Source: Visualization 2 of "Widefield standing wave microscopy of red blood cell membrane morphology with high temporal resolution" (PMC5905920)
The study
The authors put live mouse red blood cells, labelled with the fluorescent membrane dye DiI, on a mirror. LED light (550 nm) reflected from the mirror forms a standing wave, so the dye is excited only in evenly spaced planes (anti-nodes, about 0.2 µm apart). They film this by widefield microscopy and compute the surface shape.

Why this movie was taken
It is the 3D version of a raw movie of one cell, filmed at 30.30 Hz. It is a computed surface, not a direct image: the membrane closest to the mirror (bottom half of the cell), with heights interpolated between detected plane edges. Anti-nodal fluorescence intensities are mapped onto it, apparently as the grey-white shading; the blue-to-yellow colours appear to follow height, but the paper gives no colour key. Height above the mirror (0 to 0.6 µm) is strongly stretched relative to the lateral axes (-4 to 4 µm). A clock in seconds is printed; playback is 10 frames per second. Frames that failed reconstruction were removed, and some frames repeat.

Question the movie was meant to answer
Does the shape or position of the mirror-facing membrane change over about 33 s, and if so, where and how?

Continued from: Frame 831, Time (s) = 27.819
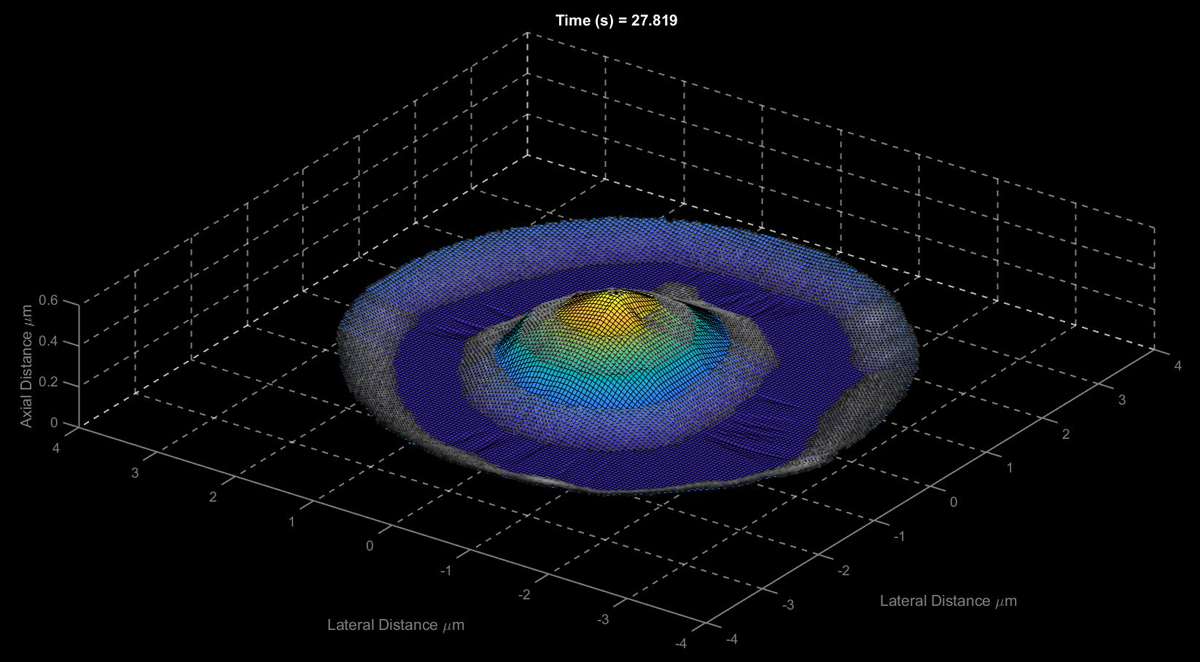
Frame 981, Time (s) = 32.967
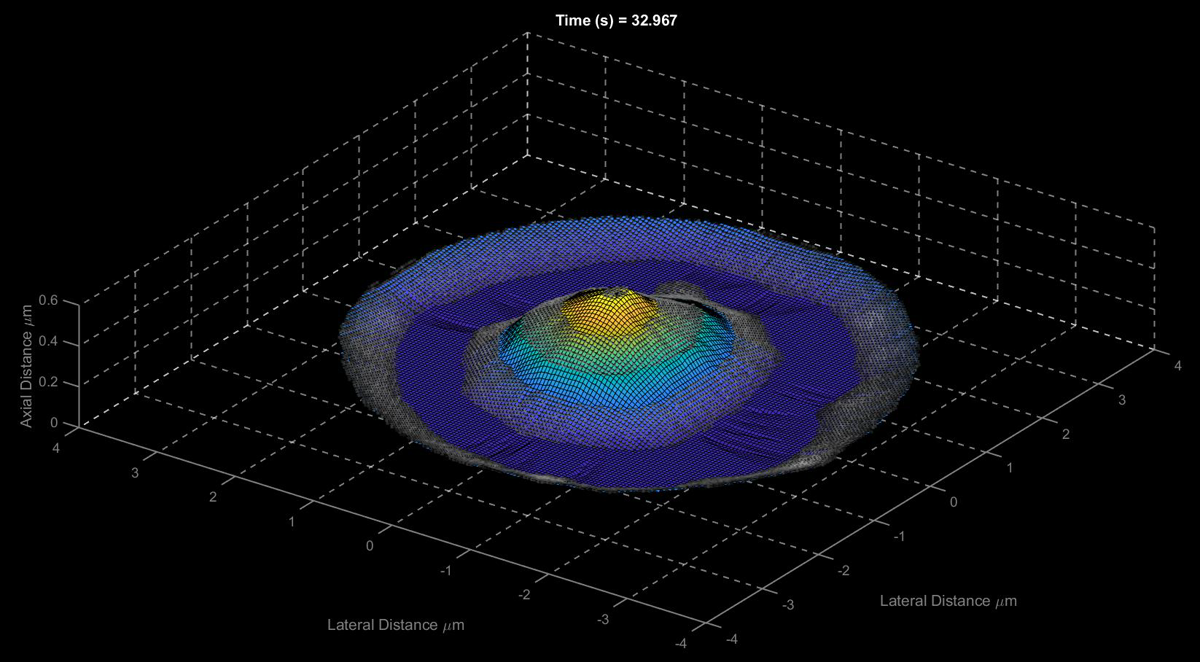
The red cell ends the 33 s still a resting discocyte. Its dimple reaches about the same height, and the low ring, outer membrane and small DiI patch stay in place, so the spectrin-supported bilayer is probably fluctuating around one stable shape.

The summit cap now fails more often: it drops out at least eight times in these last 5 s, for about 0.1 s or less each time. The latest loss, about 130 milliseconds before this moment, left a flat-topped dome, and the cap was back as a speck 66 milliseconds later. The dimple's foot and outer membrane hardly moved through this, as in the earlier dropout. In the raw movie of this cell the summit's signal rises to about 3.5% of the brightest ring above the dark band near 31 s, then falls to about 2%, and four of the eight losses come in that final fall. Such repeated, brief losses fit a centre poised at the edge of the uppermost anti-node, where a small flicker or a missed edge is enough. The dye is also dimmer by now, so faint caps are easier to miss.

The dimple's foot is more angular on one flank, within its usual variation. The scalloped outer sector keeps the notch and bulge it had at the start, so it is not a lasting local change. It may reflect a slight tilt or uneven skeletal support, though uneven DiI is not excluded.

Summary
The mirror-facing membrane is a fluid bilayer carrying DiI and tethered to an elastic spectrin-actin network. In other red cell studies, flicker is governed mainly by membrane bending and driven by thermal motion, and a direct role for ATP is disputed (PMC3416845).

Here the cell remains a discocyte from 0.033 to 32.967 s, with a domed dimple, a low ring and a rising outer membrane. The dimple shifts by about 0.05–0.07 µm at 0.231 s. The main change is at the dimple's summit. Its DiI signal in the raw movie of this cell, measured above the surrounding dark band as a share of the brightest ring, wanes from about 5% to 3% by 5.8 s, is lowest (2%) near 12 s, recovers to about 4.5% by 14–19 s, then falls to 2–3%. From 5.8 s the summit cap also drops out at least 19 times, for about 0.1 s or less each, making the dome look flat-topped. Dropouts cluster when the summit is faint; none is seen from 13.1 to 20.7 s. Each time the cap returns, although the film ends soon after the last loss.

The scalloped outer sector, with its notch and inward bulge, is present from the start and is a standing asymmetry.

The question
The movie answers partly. The resting shape and position hold: in the raw movie the low ring's borders, the dimple's foot and the spur carrying the DiI patch end, at nearly all angles, within about 0.05 µm of where they began, with no net drift. The whole cell shifts back and forth along one axis by about 0.03 µm, every contour together, probably stage or camera vibration. The dimple's centre does change: it wanes and recovers over seconds, and loses its cap in tenths of a second. The roughly 0.1 µm flat tops are probably small dips or missed edges made larger by interpolation; in matched raw frames the summit really is fainter, but camera noise could contribute. No sustained spreading or sliding appears. Heights between anti-nodes are not measured. This is one cell.

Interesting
1. The DiI patch beside the dimple is the tip of a spur from the dimple's foot, and its reach, about 2.26 µm from the centre, is unchanged for 33 s. DiI free in a fluid bilayer should disperse, so the spur is probably a low membrane ridge meeting the first anti-node, perhaps held by the skeleton. Confidence is good that it is continuous with the foot, moderate for a ridge. A second excitation wavelength would move the planes and reveal a ridge; photobleaching recovery would test dye exchange.

2. The summit wanders over seconds while the rings around it hold steady. Slow bending of the dimple, with fluid shifting beneath it, could do this. Recovery between 13 and 20 s argues against bleaching alone. Confidence is moderate, because the signal is faint. By contrast, edge jitter at single points on the flank and low ring is barely above what camera noise alone would give, so this movie does not show that the flank flickers more. In another study of adherent human cells the raised ring fluctuated more than the dimple (PMC6773780). Fixed cells would give the error baseline; ATP depletion would test the cause.

3. DiI dims by about 24%, and the computed outer outline narrows by roughly 2.5%. The narrowing is not real: the half-brightness edge of the cell stays at about 3.27 µm, whereas an edge set at a fixed brightness shrinks as the dye fades. Bleaching probably also makes late cap dropouts more frequent. Confidence is good for the outline, moderate for the dropouts. Varying light dose would test this.

